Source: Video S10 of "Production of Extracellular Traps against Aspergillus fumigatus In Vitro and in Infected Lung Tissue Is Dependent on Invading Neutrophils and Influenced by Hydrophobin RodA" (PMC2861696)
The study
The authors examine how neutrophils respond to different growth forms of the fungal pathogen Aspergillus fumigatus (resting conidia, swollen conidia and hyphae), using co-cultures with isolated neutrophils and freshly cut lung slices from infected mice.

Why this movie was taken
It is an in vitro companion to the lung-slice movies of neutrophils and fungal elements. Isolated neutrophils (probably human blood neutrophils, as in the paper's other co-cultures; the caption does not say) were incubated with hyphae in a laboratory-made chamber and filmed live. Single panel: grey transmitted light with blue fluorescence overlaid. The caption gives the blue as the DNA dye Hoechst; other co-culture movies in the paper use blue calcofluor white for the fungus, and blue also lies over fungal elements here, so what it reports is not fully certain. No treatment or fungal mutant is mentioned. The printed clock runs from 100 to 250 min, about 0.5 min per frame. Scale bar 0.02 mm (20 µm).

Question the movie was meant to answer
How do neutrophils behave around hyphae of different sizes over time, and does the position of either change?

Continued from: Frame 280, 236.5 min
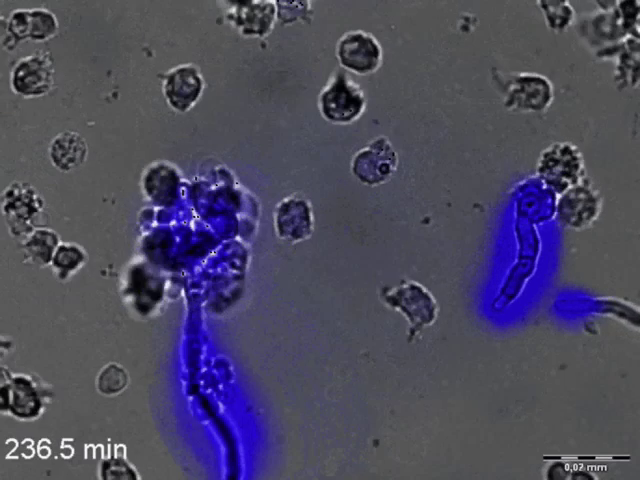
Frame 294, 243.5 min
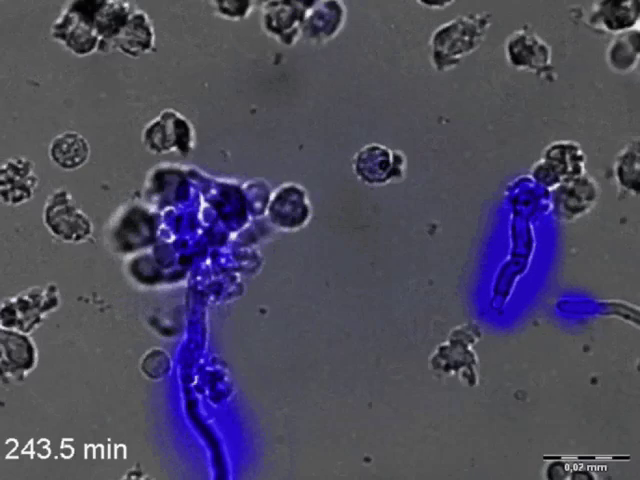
Neutrophils in the cluster are dying and pulling at once, and the 70-µm hypha keeps being swept the same way, with one rebound. Its distal shaft advances a few micrometres by 238 min, springs back about 3–4 µm by 240 min, then sweeps about 7 µm onward by 242.5 min, as two dark neutrophils bulge from the cluster on that side. This again fits local traction, since the 30-µm hypha and the long hypha's tip hold still. The rebound suggests that one pulling cell let go before others took over. The dying cell's vesicles stay put while the shaft rides over them and back, supporting attachment to the substrate.

A pale balloon over 10 µm wide appears at the cluster's base by 240 min, bounded by a dark, arc-like rim, then collapses to a dark scrap, and others swell at its far edge. Lysis is probably spreading among the attackers, with no NET evident.

A smooth cell glides about 10 µm to touch the hypha, probably passively, while three free neutrophils clump away from visible fungus.

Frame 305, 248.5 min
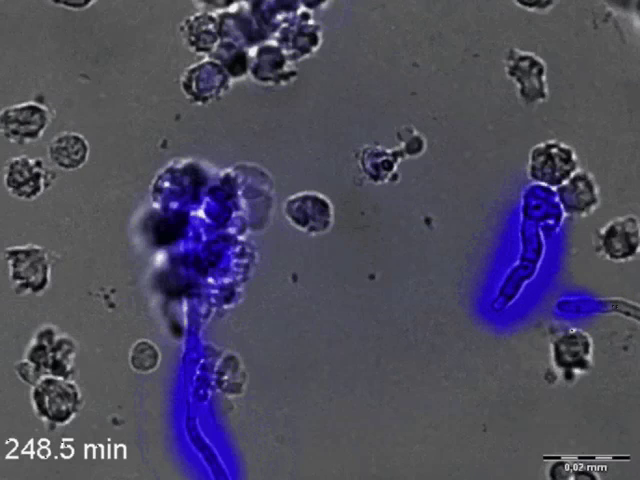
Neutrophils are now gathering on one another as much as on fungus. Two groups merge by 247.5 min into an aggregate about 30 µm wide. Several cells carry signal, perhaps from hidden fungus or dying-cell DNA, so the clumping I placed away from visible fungus may have been toward an unseen element. Swarming signals such as leukotriene B4 could contribute.

Attack continues on two hyphae. A free neutrophil crawls about 13 µm to join the 70-µm hypha's cluster, touching it by 247 min. Another travels about 27 µm, speeding up late, to lie close to the long hypha's tip. The 70-µm hypha's distal shaft swings about 5 µm and back, and the 30-µm hypha's conidial end shifts about 3 µm alongside its two neutrophils, its tip fixed.

Death advances too: a pale balloon enlarges to about 10 × 15 µm at the cluster's edge, and an isolated cell shrinks as it extrudes a stalked bleb, suggesting death without an evident NET.

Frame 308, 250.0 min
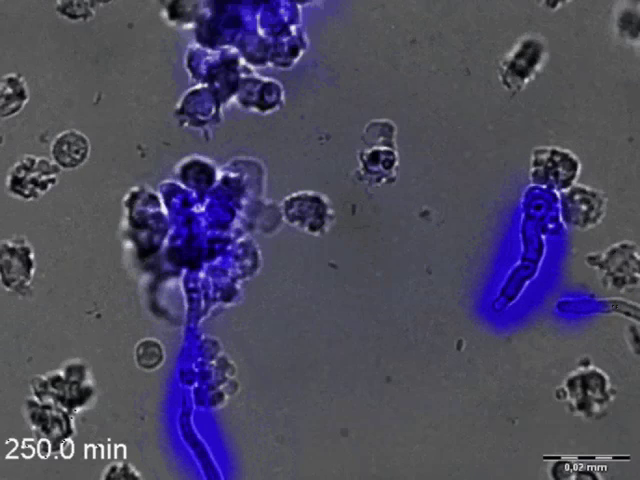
Neutrophils in the 70-µm hypha's cluster are breaking down and reshaping while live ones hold on. The large pale balloon divides into two lobes by 249 min, and one reaches the ruffling neighbour neutrophil by 249.5 min. Another thin-rimmed balloon, about 8 µm wide, opens at the cluster's base. Probably the cortex is losing its grip on the membrane in lysing cells, still without an evident NET. The isolated cell's stalked bleb also pales and widens against its body.

The separate aggregate extends about 6–7 µm toward this cluster, mostly after 249 min, and its signal strengthens with a fungus-like halo. That supports a hidden fungal element inside it, though cell-to-cell attraction may still contribute.

The neutrophil near the long hypha's tip moves about 10 µm away, so its approach ended without lasting attachment. Neither that tip nor the 30-µm hypha moves, and the 70-µm shaft shifts only 1–2 µm: through the last frame, contact alone does not ensure transport.

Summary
Neutrophils crawl to *Aspergillus* elements, adhere, spread along the wall and pull, probably by actomyosin traction through adhesion receptors. Attachment is reversible, and pulling moves elements unevenly. A cell-laden tangle with its long hypha travelled about 35 µm between 100 and 119 min, and the hypha's tip moved 20–25 µm back by 138 min, while the germling stayed put and the 30-µm hypha was only nudged. A neutrophil overlapped the 12-µm germling and left near 145 min; another covered it at 157.5–158.5 min and towed it from 162.5 min, at over 10 µm/min between 171.5 and 173.5 min. One end still projected at 179.5 min, so its full engulfment was never shown.

Other neutrophils slid a short, covered element, then repeatedly rotated it beside the 70-µm hypha (158–202 min), with what was probably a second small germling alongside. By 233 min neutrophils had piled into a compact cluster at the 70-µm hypha's conidial half, where cells joined, left and apparently lysed until 250 min. Its free shaft, after swings of 3–6 µm, was swept about 25 µm to one side between 232 and 247 min, with a brief rebound. The 30-µm hypha gained up to four neutrophils but only pivoted slightly.

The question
The movie answers clearly that positions change on both sides. Neutrophils approach, climb over, leave and regroup, and fungal elements are dragged (100–138 min), towed (162.5–176.5 min), rotated (176.5–202 min) or swept sideways (232–247 min). Stationary neighbouring elements argue against general drift, although some rounded cells may drift.

The role of size is only partly answered. One cell probably held an engulfed conidium (175.5–182 min), one covered and carried the germling, and longer elements gathered several neutrophils along part of their length. Yet mobility did not follow length: a long hypha moved far, while the 30-µm hypha ends almost where it began (compare 100 and 250 min). Attachment and coordinated pulling may matter more, but each size has only one or two examples.

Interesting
1. *No measurable fungal growth.* The 30-µm hypha kept its length for 150 min, and the germling did not lengthen even before capture. Neutrophil products, dye, light, cold or poor medium could arrest growth. I am fairly sure of the observation, not the cause. Test: film hyphae without neutrophils, dye or fluorescence excitation.

2. *Fungal compartments light up one by one.* The germling brightened at 142–148.5 min, the 30-µm hypha more slowly, and the 70-µm hypha's bare distal end only after about 155 min. Hoechst entering compartments as their membranes fail would explain this, and would fit the lack of growth; a wall dye is less likely but not excluded. Confidence is low to moderate. The long hypha's signal over its tip alone is probably not biological: it stops at the same place for about 100 min, near the edge of the illuminated area. Test: use separate wall, DNA and viability dyes, with septa marked.

3. *Recruitment alongside lysis.* Cells kept joining clusters while others ballooned, often more than once (219–250 min), and a separate aggregate formed by 247.5 min. Swarming signals such as leukotriene B4, known to organise neutrophil swarms on fungi (PMC9576560), or a hidden fungal element could drive this. Confidence is moderate for lysis and low for the signal. Test: block leukotriene B4 receptors, with membrane-impermeant DNA dye and NET markers.

